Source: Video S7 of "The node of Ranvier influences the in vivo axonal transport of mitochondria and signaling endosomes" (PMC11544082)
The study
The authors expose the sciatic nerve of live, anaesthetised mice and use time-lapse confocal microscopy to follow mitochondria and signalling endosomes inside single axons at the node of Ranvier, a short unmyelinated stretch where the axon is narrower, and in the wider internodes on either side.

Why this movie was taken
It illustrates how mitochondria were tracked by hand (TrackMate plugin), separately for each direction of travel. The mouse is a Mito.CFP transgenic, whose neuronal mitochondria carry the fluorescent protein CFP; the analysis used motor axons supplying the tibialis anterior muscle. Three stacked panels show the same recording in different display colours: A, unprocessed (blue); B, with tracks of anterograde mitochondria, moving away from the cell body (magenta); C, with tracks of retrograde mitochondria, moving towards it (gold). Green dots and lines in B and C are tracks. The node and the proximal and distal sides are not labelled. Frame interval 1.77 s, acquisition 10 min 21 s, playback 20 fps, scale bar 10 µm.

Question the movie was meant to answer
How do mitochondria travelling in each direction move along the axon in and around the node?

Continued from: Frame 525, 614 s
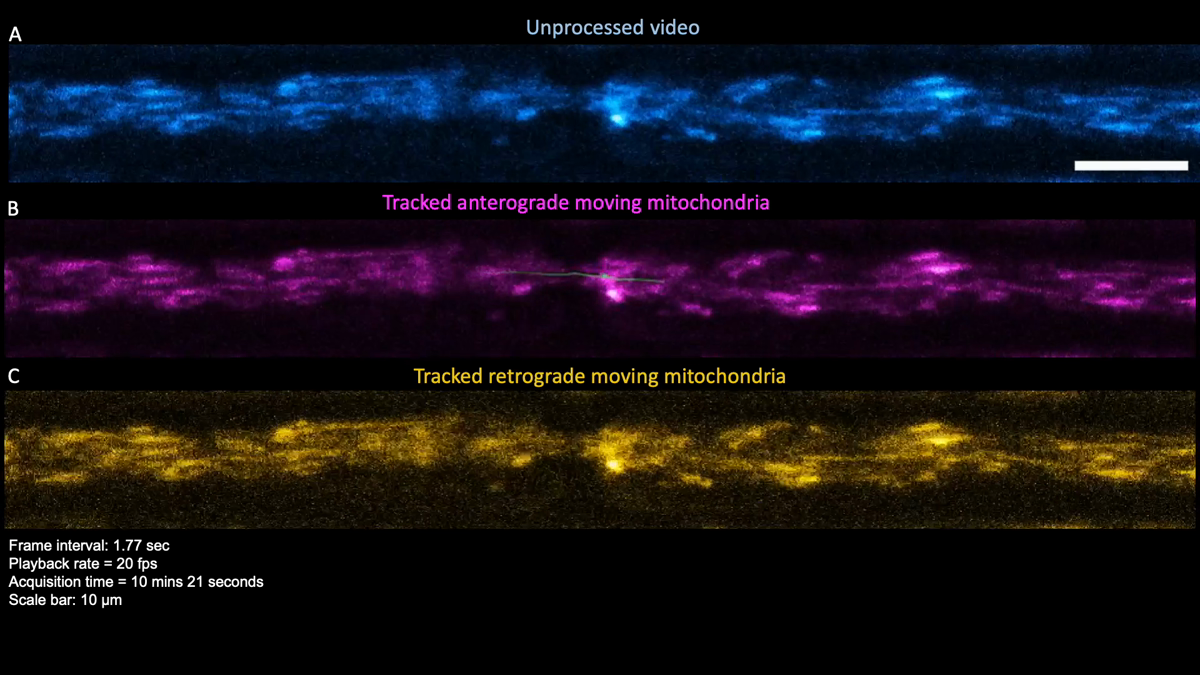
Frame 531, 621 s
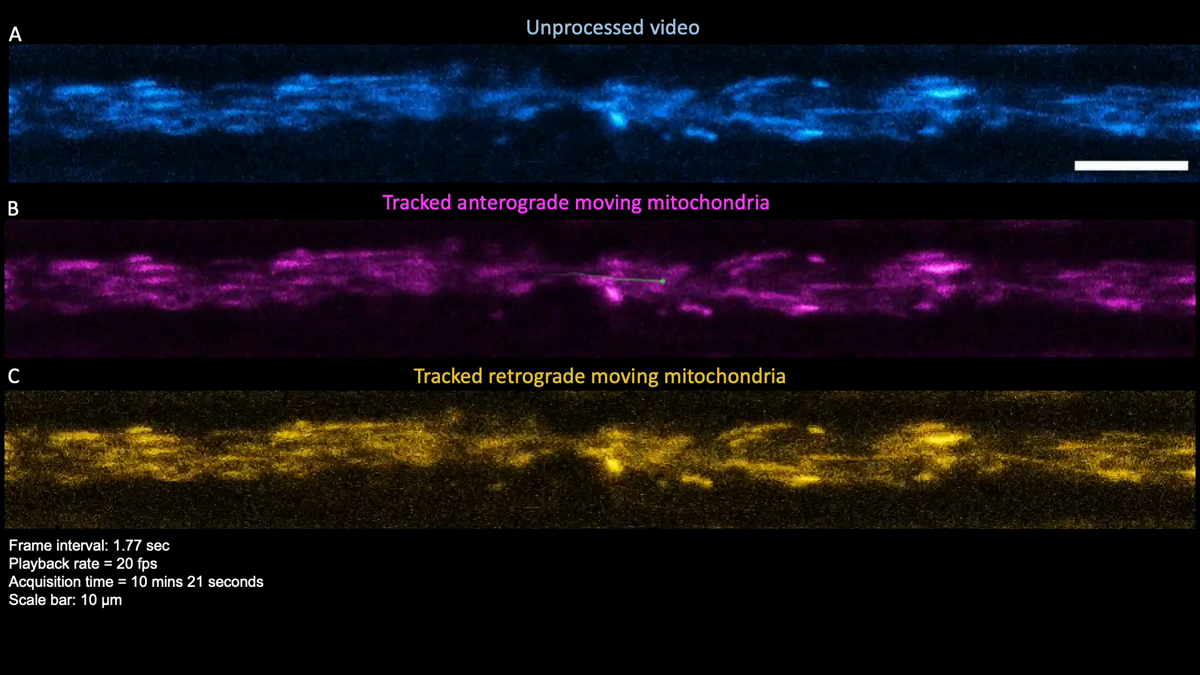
Kinesin-1 has probably carried the last marked anterograde mitochondrion clear of the node. Its mark advances about 4.5 µm, from beside the anchored cluster into the distal internode, at roughly 0.7 µm/s. That is only slightly below the 0.75–0.8 of its approach, so passing the parked group hardly held it up. The track ends because the recording ends, not because the organelle is seen to dock. No retrograde mitochondrion is marked.

In the proximal internode, rods sharpen, blur and change outline together without travelling, again as a focal shift would produce, and the cluster dims in place.

Over ten minutes, mitochondria crossed this node in both directions. Several slowed or briefly stopped at or just beside it, retrograde ones for longest, but others did not, and comparable stops occurred in the internodes. Crowding, tethering and intermittent motor engagement therefore all remain plausible, and this one axon cannot separate them.

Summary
In this living motor axon, CFP-labelled mitochondria are mostly parked, while a minority run along microtubules, presumably driven outward by kinesin-1 and homeward by dynein. The likely nodal constriction is a gap of 4–5 µm between crowded internodes, probably node plus paranodes. Its identity and orientation are inferred, from shape and from track direction.

Two anterograde mitochondria passed through the gap by 37 s, and a retrograde one crossed between 42 and 52 s after creeping along the distal edge. Opposing mitochondria met at the proximal edge at 169 s and had separated by 192 s. Two retrograde mitochondria crossed in succession around 213–234 s. No mitochondrion was tracked at 368–375 s, a lull in sparse traffic. Four anterograde ones then crossed by 447 s, with a retrograde one passing three of them (414–435 s). A retrograde mitochondrion stood still in the gap at 457–464 s, and slow opposing passages followed at 535–572 s. The last tracked mitochondrion cleared the node by 621 s.

The distal-edge cluster kept its place among its neighbours. A shared drift of 1–2 µm and focal changes explain most other alterations.

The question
The movie answers this for one axon. About fifteen anterograde and ten retrograde mitochondria cross the node, along converging paths. Most anterograde crossings ran at 0.4–0.9 µm/s and retrograde ones at 0.4–0.75, or 0.2 for one that stopped. Averaged over all marked movement, mitochondria made about 0.8 µm/s in the internodes in both directions, against roughly 0.6 anterograde and 0.45 retrograde at and beside the node. Internodal runs often reached 1.0–1.4 µm/s and once 1.7.

Some cargo stopped briefly at the node: retrograde ones for about 7 s inside the gap (457–464 s) and beside the cluster (535–542 s), anterograde ones for 2–4 s at the proximal edge (165–167 s, 318–321 s).

Slowing was not obligatory: one mitochondrion crossed at about 1 µm/s between 127 and 169 s. Nor were stops special to the node: retrograde mitochondria halted for 5–9 s in the distal internode (96–105 s, 143–161 s, 178–184 s), and an anterograde one dropped to 0.15 µm/s there (192–234 s). One hand-tracked axon suggests a tendency to slow at the node, perhaps stronger for retrograde cargo, but establishes neither its cause nor a difference between directions.

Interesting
1. Bright, rounded mitochondria stay at only the distal edge of the gap (0–621 s). This could be a docking site, perhaps syntaphilin-dependent, or damaged organelles awaiting removal. In mouse saphenous nerve, high-frequency firing did not add mitochondria near nodes (PMC3876979), so local energy demand alone may not explain it. I am confident they persist, but not why. Imaging many nodes with membrane-potential and mitophagy reporters, and removing syntaphilin, would test this.

2. Some retrograde mitochondria slow or halt before the narrow part, at the cluster-lined distal edge (37–42 s, 192–213 s, 286–299 s, 535–542 s). Parked organelles or changing microtubule spacing may resist entry. Confidence is low to moderate, since others passed steadily. Comparing nodes with and without clusters, then mapping microtubules by electron microscopy in the same axons, would help.

3. Opposing mitochondria pass within or beside the narrow axon, sometimes while one or both are slow (165–192 s, 312–313 s, 414–435 s, 457–465 s, about 558 s). They probably use separate microtubules but may hinder each other: at 457–465 s the stopped retrograde one restarted just as the anterograde one went by. Yet some halts began before the partner arrived or came after it had passed. Passing is secure; hindrance is a guess. Faster volumetric imaging could compare many solitary and opposed crossings.

